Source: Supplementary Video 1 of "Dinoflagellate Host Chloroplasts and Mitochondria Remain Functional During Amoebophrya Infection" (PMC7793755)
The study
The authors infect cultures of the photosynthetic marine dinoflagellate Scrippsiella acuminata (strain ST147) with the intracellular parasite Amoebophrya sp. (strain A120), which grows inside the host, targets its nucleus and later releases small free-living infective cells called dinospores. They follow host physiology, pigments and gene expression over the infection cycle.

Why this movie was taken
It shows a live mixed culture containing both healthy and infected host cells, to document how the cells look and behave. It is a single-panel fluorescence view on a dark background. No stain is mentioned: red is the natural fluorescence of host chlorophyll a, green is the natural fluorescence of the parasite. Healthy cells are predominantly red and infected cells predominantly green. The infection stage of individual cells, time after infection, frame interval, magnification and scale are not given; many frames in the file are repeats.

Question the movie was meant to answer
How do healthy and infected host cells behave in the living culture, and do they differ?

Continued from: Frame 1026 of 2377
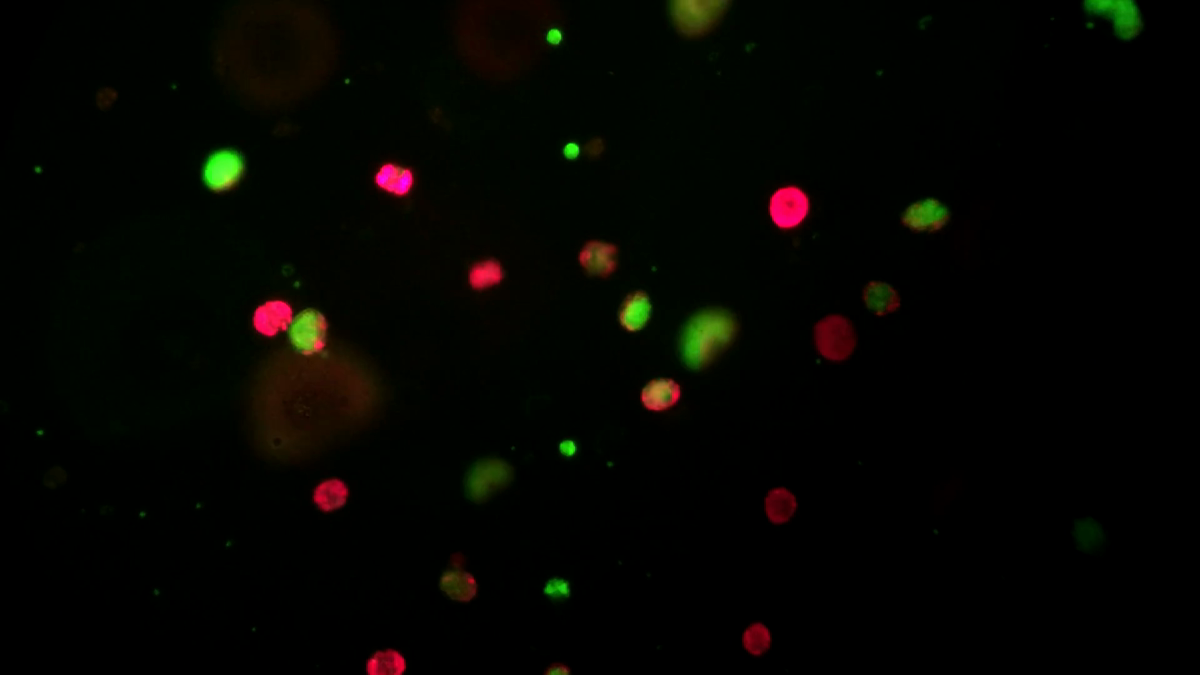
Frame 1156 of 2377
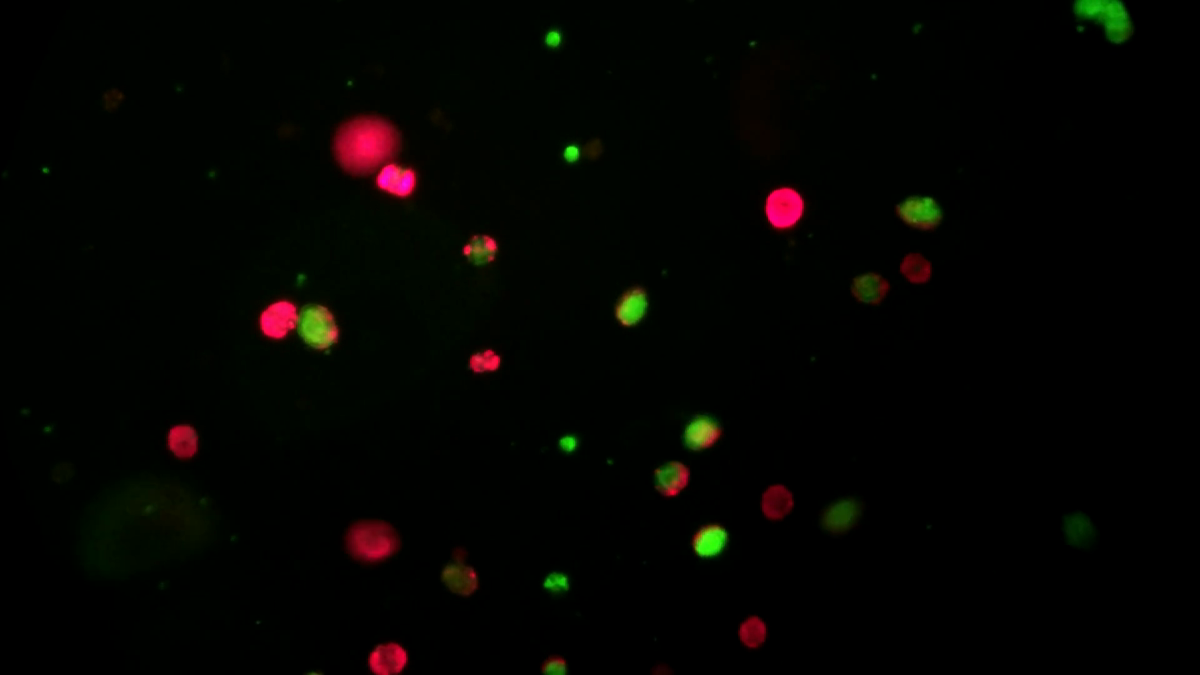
Swimming capacity still overlaps broadly between the two groups, and both contain fast, slow and resting cells. The parasite-dominated host that entered from the left keeps going and leaves past the top edge at about three body lengths between sampled moments. Two deep chlorophyll-rich hosts entering from the left match that pace, one slightly exceeding it. Another parasite-rich host travels some ten body lengths down through the field on a nearly straight path, then turns to show chlorophyll on one side. A patchy host curves around and doubles back. Such steering suggests that infected hosts still coordinate both flagella and fuel them, probably from reserves plus whatever photosynthesis remains.

Speed also changes within cells: one parasite-dominated host slows as it comes into focus. A small healthy host swims up to the stationary infected cell on the left, skirts it and heads back, another brief encounter. That infected cell's healthy neighbour stays beside it throughout, so not every contact is fleeting, yet no parasite transfer is visible.

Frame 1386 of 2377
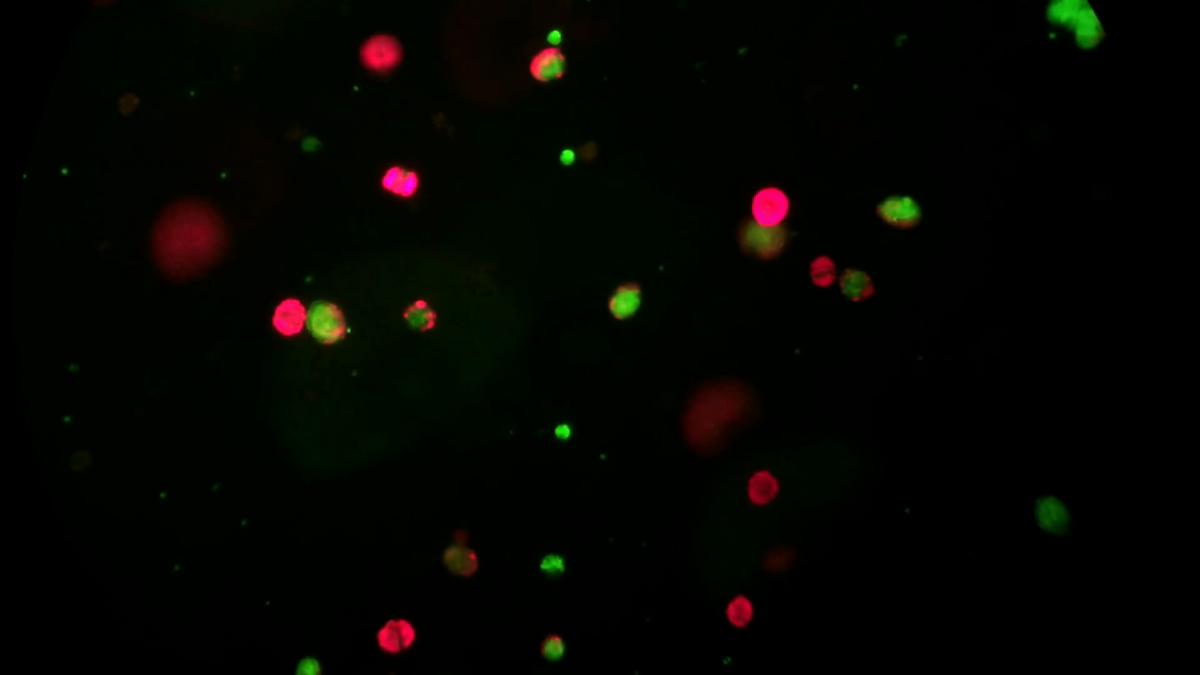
An infected host keeps up a long, steady run, though the fastest swimmers here are chlorophyll-rich. The patchy host, with parasite and chlorophyll signal side by side, leaves the central group and follows one long arc of about fifteen body lengths to the top edge, at nearly constant pace. A healthy host on the left makes a similar curved climb, no faster, but two deep chlorophyll-rich hosts cross the field about twice as fast. As the infected host turns, its chlorophyll shows first as a rim around the parasite signal, then as one broad side, so the trophont probably leaves many plastids in place.

Other infected hosts differ: a parasite-dominated one nearly rests, then swims off, while another with scattered chlorophyll clumps meanders slowly, turning as it goes. Weak or uncoordinated flagellar beating could explain the latter.

The tiny parasite-fluorescent points behave in two ways. One creeps around the resting infected host on the left and reaches its edge, perhaps drifting; no entry is visible. Another, nearby, starts slowly and then runs over four body lengths in about 30 frames, as fast as the quickest hosts. Dinospores are flagellated swimmers (PMC6176090), so it is probably one searching for a host.

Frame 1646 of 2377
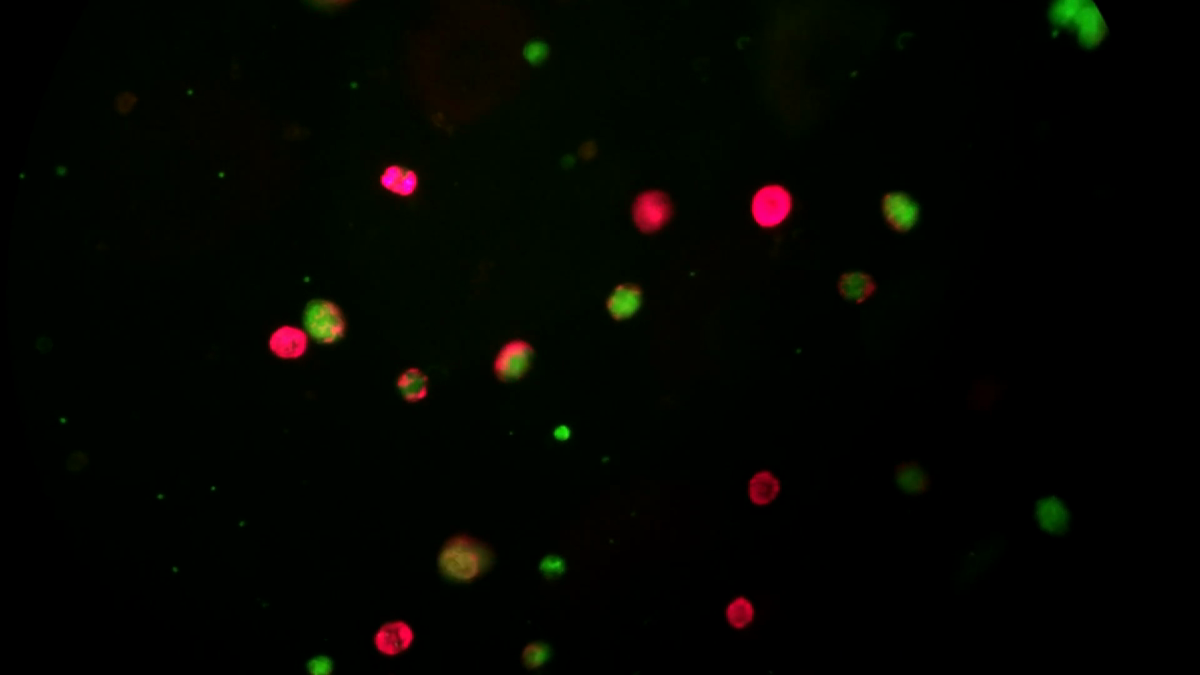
Infected hosts match or outpace their nearest healthy neighbour, although a deep chlorophyll-rich cell on the left is briefly faster than all of them. The patchy host turns slowly near the top edge, then descends toward the centre at fairly steady pace, about ten body lengths in all, its chlorophyll-rich side changing as it rotates. A healthy host arcs nearby more slowly, while a parasite-dominated host leaves the bright healthy cell, brushes past the patchy host and speeds up toward the top edge. The flagella are probably still coordinated in both infected cells. By contrast, the host with scattered chlorophyll clumps turns but travels only about two body lengths, so infected hosts still vary widely.

One compact parasite-fluorescent body, steadily bright until about frame 1460, loses more than half its signal in the next 75 frames, turns irregular, and is nearly gone by the end. The particle beside it stays clear, which argues against focus, and two other compact bodies keep nearly all their brightness, which argues against bleaching. Membrane rupture with leakage of its fluorescent content is likelier. No dinospores visibly emerge.

The resting infected host below the centre looks larger because a parasite-rich swimmer arrives and overlaps it, so this is not parasite growth.

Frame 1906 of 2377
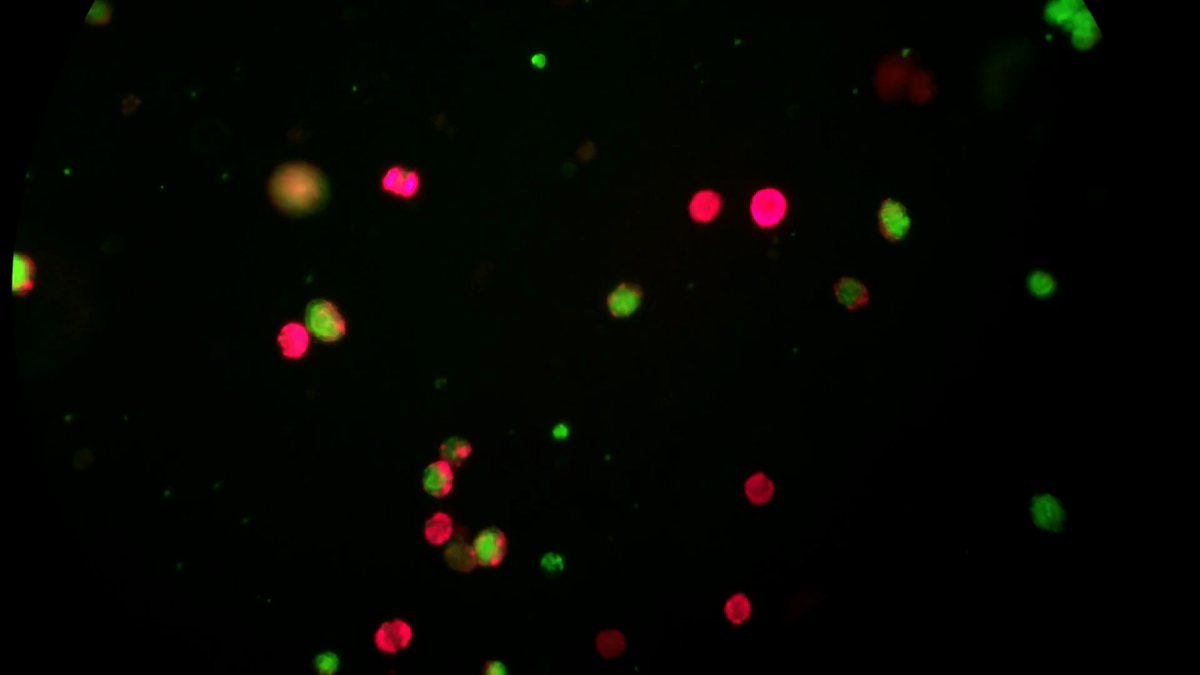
Healthy and infected hosts still overlap in behaviour, but this time a healthy host outpaces its nearest infected neighbours. It swims a curved path of about a dozen body lengths from beside the bright healthy cell to the group below the centre, brushing a compact parasite-fluorescent body and leaving it in place. The patchy infected host slows from nearly two body lengths between sampled moments to small shifts and turns. The same cell recently swam far, so it is probably pausing or impeded by contact, not newly paralysed. The host with scattered chlorophyll clumps drifts down and settles against it, with no visible parasite transfer.

Elsewhere infection still permits travel: a host with chlorophyll on one side enters at upper left and, if I follow the same cell, covers roughly nine body lengths before slowing at the left edge.

The enlarged resting host resolves into a dim cell and a parasite-rich neighbour, confirming overlap rather than parasite growth.

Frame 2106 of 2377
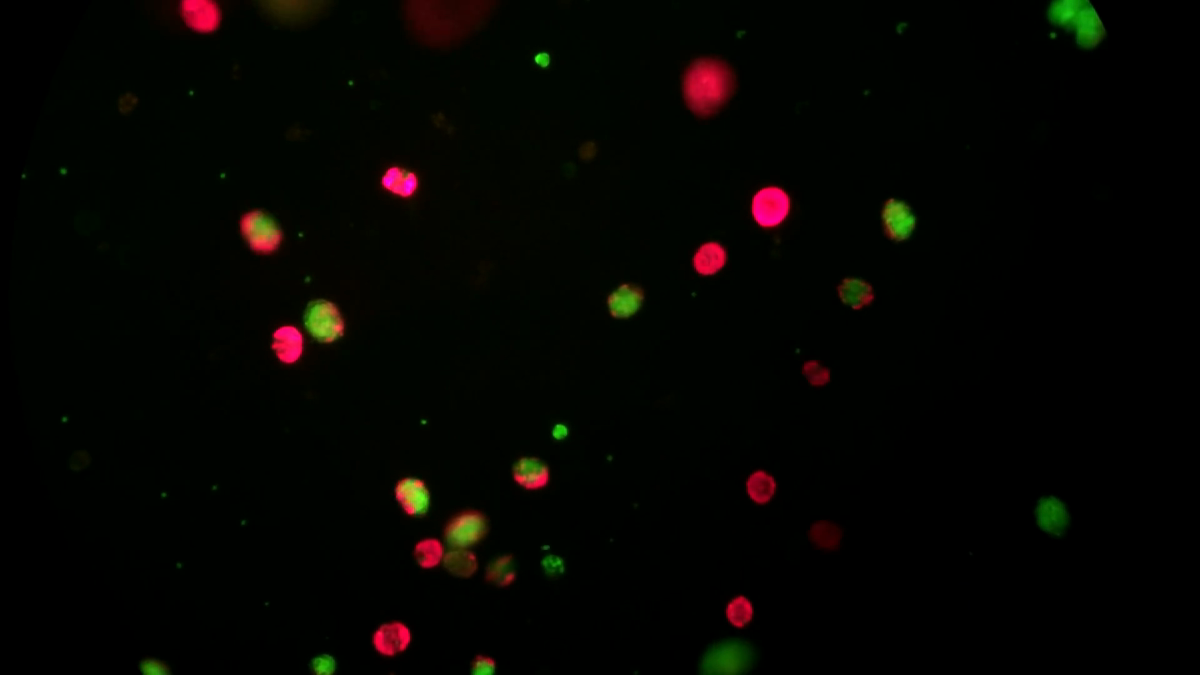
Healthy and infected hosts switch between resting and swimming, and reach similar top speeds. The infected host at the left edge barely moves at first, then runs down to the lower edge at about three body lengths between sampled moments. A healthy host climbs from the lower group toward the bright healthy cell at nearly that pace. Infection therefore has not removed this host's ability to start a fast run, so its flagella and their energy supply probably still work.

Another infected host comes into focus as it descends about ten body lengths, with a pause midway; its chlorophyll surrounds the parasite signal before appearing on one side. The patchy host moves off slowly by two or three body lengths, supporting a pause rather than paralysis. The host with scattered chlorophyll clumps skirts it and separates, with no visible parasite transfer.

A tiny parasite-fluorescent point swims faster than any host: late in this interval it covers about nine body lengths in under 50 frames, arcing past the descending host, grazing the edge of the patchy host and swimming on without entering. Another makes a straight dash earlier. Such speed on a curved path among stationary points fits free, flagellated dinospores rather than particles carried by host currents.

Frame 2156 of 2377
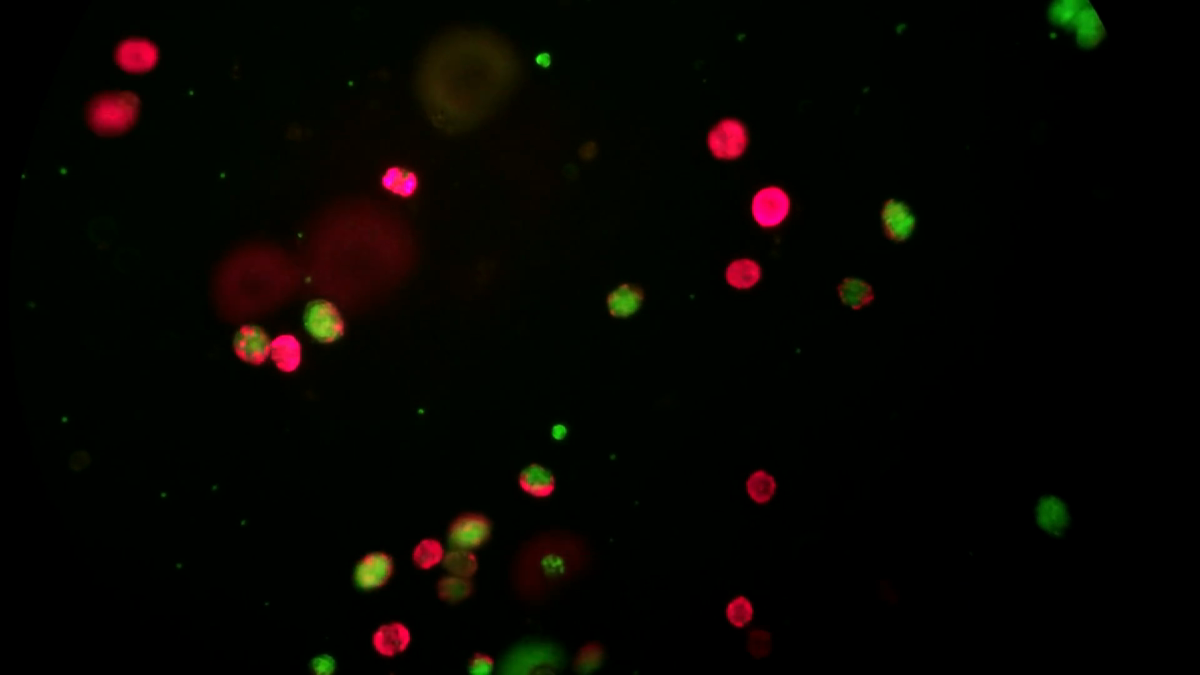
Infected hosts again swim steadily beside healthy ones, and resting still gives way to travel. A parasite-dominated host at another depth crosses the lower edge at an even pace, about five body lengths. An infected host on the left descends about three as it rotates, its chlorophyll appearing on one side, then as scattered patches, then as a partial rim around the parasite signal. Peripheral plastids carried by whole-cell rotation explain this better than rapid pigment loss. It ends against the healthy companion of the resting infected host, nudging it slightly, with no visible parasite transfer.

Near the lower group, the infected host that had descended there first turns in place, then slips past a healthy cell and moves off by about two body lengths, probably regulating its beating. The patchy host beside it stays where it is and only turns slightly. The scattered-clump host slides slowly to the dim cell. Chlorophyll-rich hosts head several ways, and one skirts a resting neighbour before descending, which argues against flow.

Chlorophyll now surrounding the faint parasite-fluorescent body below centre comes from a blurred swimmer passing at another depth, not a new infection.

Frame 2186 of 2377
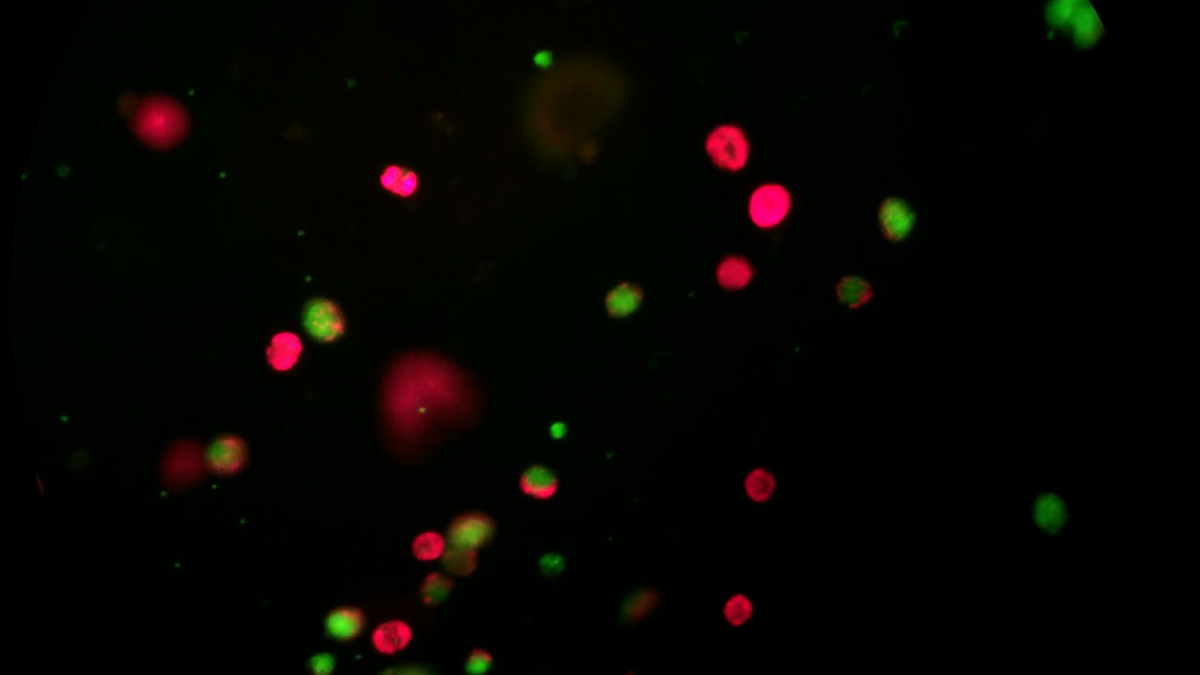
Infected and healthy hosts keep swimming side by side, though the longest travel here belongs to chlorophyll-rich cells. Two deep ones cover roughly five body lengths on different courses. The infected host that had nudged the healthy companion separates and descends about three body lengths, its chlorophyll changing from scattered patches to a partial rim to one side. This again fits flagella-driven rotation of a cell that keeps plastids around its trophont. A parasite-dominated deep host covers a similar distance as it leaves past the lower edge, and a mixed-signal one near the top matches it, so the healthy lead is modest.

The healthy companion and its infected neighbour barely move, so resting still occurs in both groups.

The faint parasite-fluorescent body stands alone again because the deep chlorophyll-rich swimmer has moved on, confirming overlap rather than infection. That swimmer now overlaps another deep host; their heart-shaped outline is two cells, not division or swelling, and the parasite-fluorescent point within it was already there and stays put.

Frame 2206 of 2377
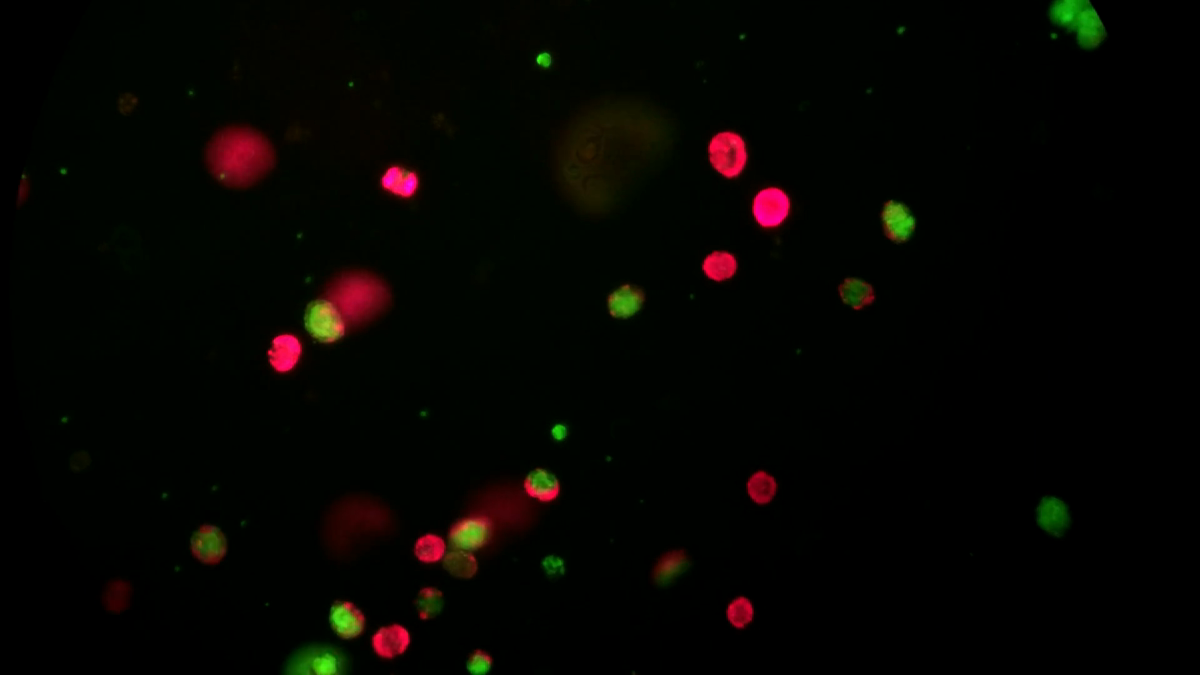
Healthy hosts again make the longest moves, but the margin is small and infected hosts keep swimming. The two deep chlorophyll-rich cells that made the heart shape separate in opposite directions, confirming simple overlap and arguing against flow. One swims up about two body lengths, then stops where it overlaps the resting infected host. Because it is far out of focus, probably neither touches the other. Its partner continues down to the lower group, and the parasite-fluorescent point stays behind, belonging to neither.

The infected host on the left descends about two body lengths while turning, its chlorophyll patches shifting around the parasite signal. A chlorophyll-rich cell it overlapped covers nearly four and leaves it behind. A mixed-signal host near the lower group climbs more slowly. All probably rely on flagella.

A blurred parasite-rich host enters from the lower edge over a stationary parasite-dominated cell, so the enlarged signal there is overlap, not parasite growth or release.

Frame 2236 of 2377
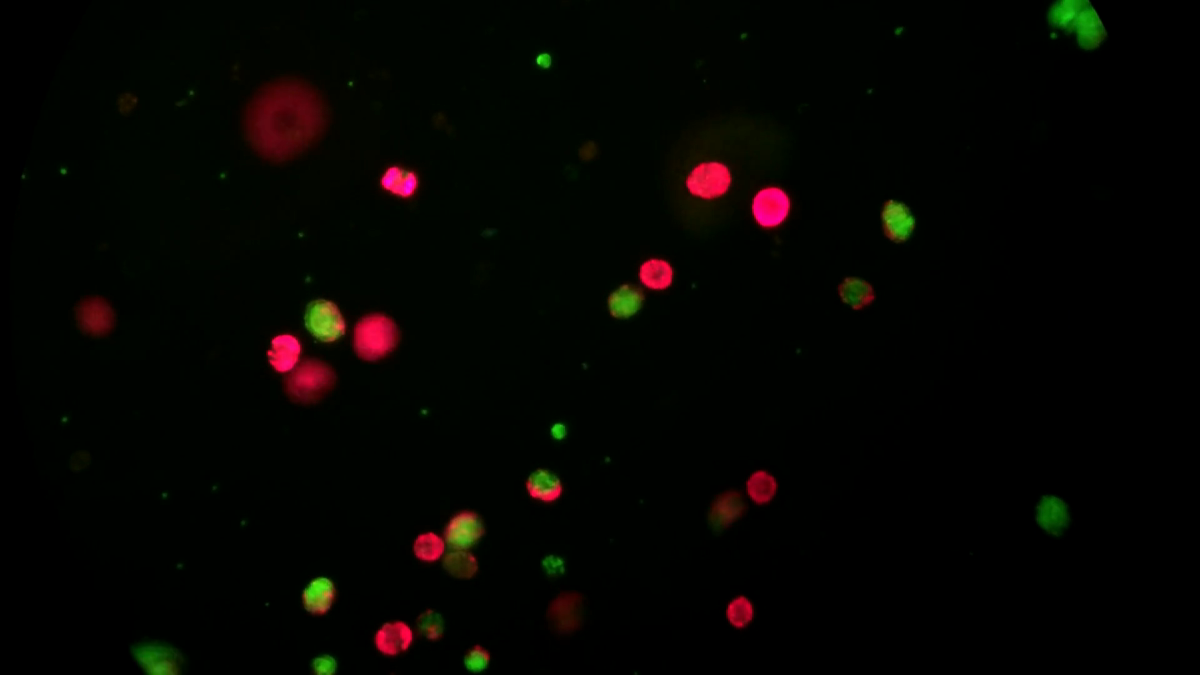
Healthy hosts do most of the long-distance swimming, while infected hosts also travel. A deep chlorophyll-rich cell climbs three to four body lengths to the resting infected host's healthy companion. Another enters at the left edge and descends similarly, while a third leaves the lower group, then turns back upward. These divergent courses suggest independent flagellar swimming. A mixed-signal host climbs about two body lengths, and the parasite-rich host at the lower edge moves off its stationary neighbour, confirming overlap rather than growth. The left-side infected host also descends, but near the lower edge I cannot separate it reliably from that swimmer.

The cell that overlapped the resting infected host swims into its focal plane, lies beside it, briefly shows a dim centre, then moves away. Contact was therefore possible after all, though no parasite transfer is visible. Another healthy host moves nearly two body lengths to the central parasite-dominated cell and slows beside it. The patchy host mostly rests, so infection alone still does not predict motility.

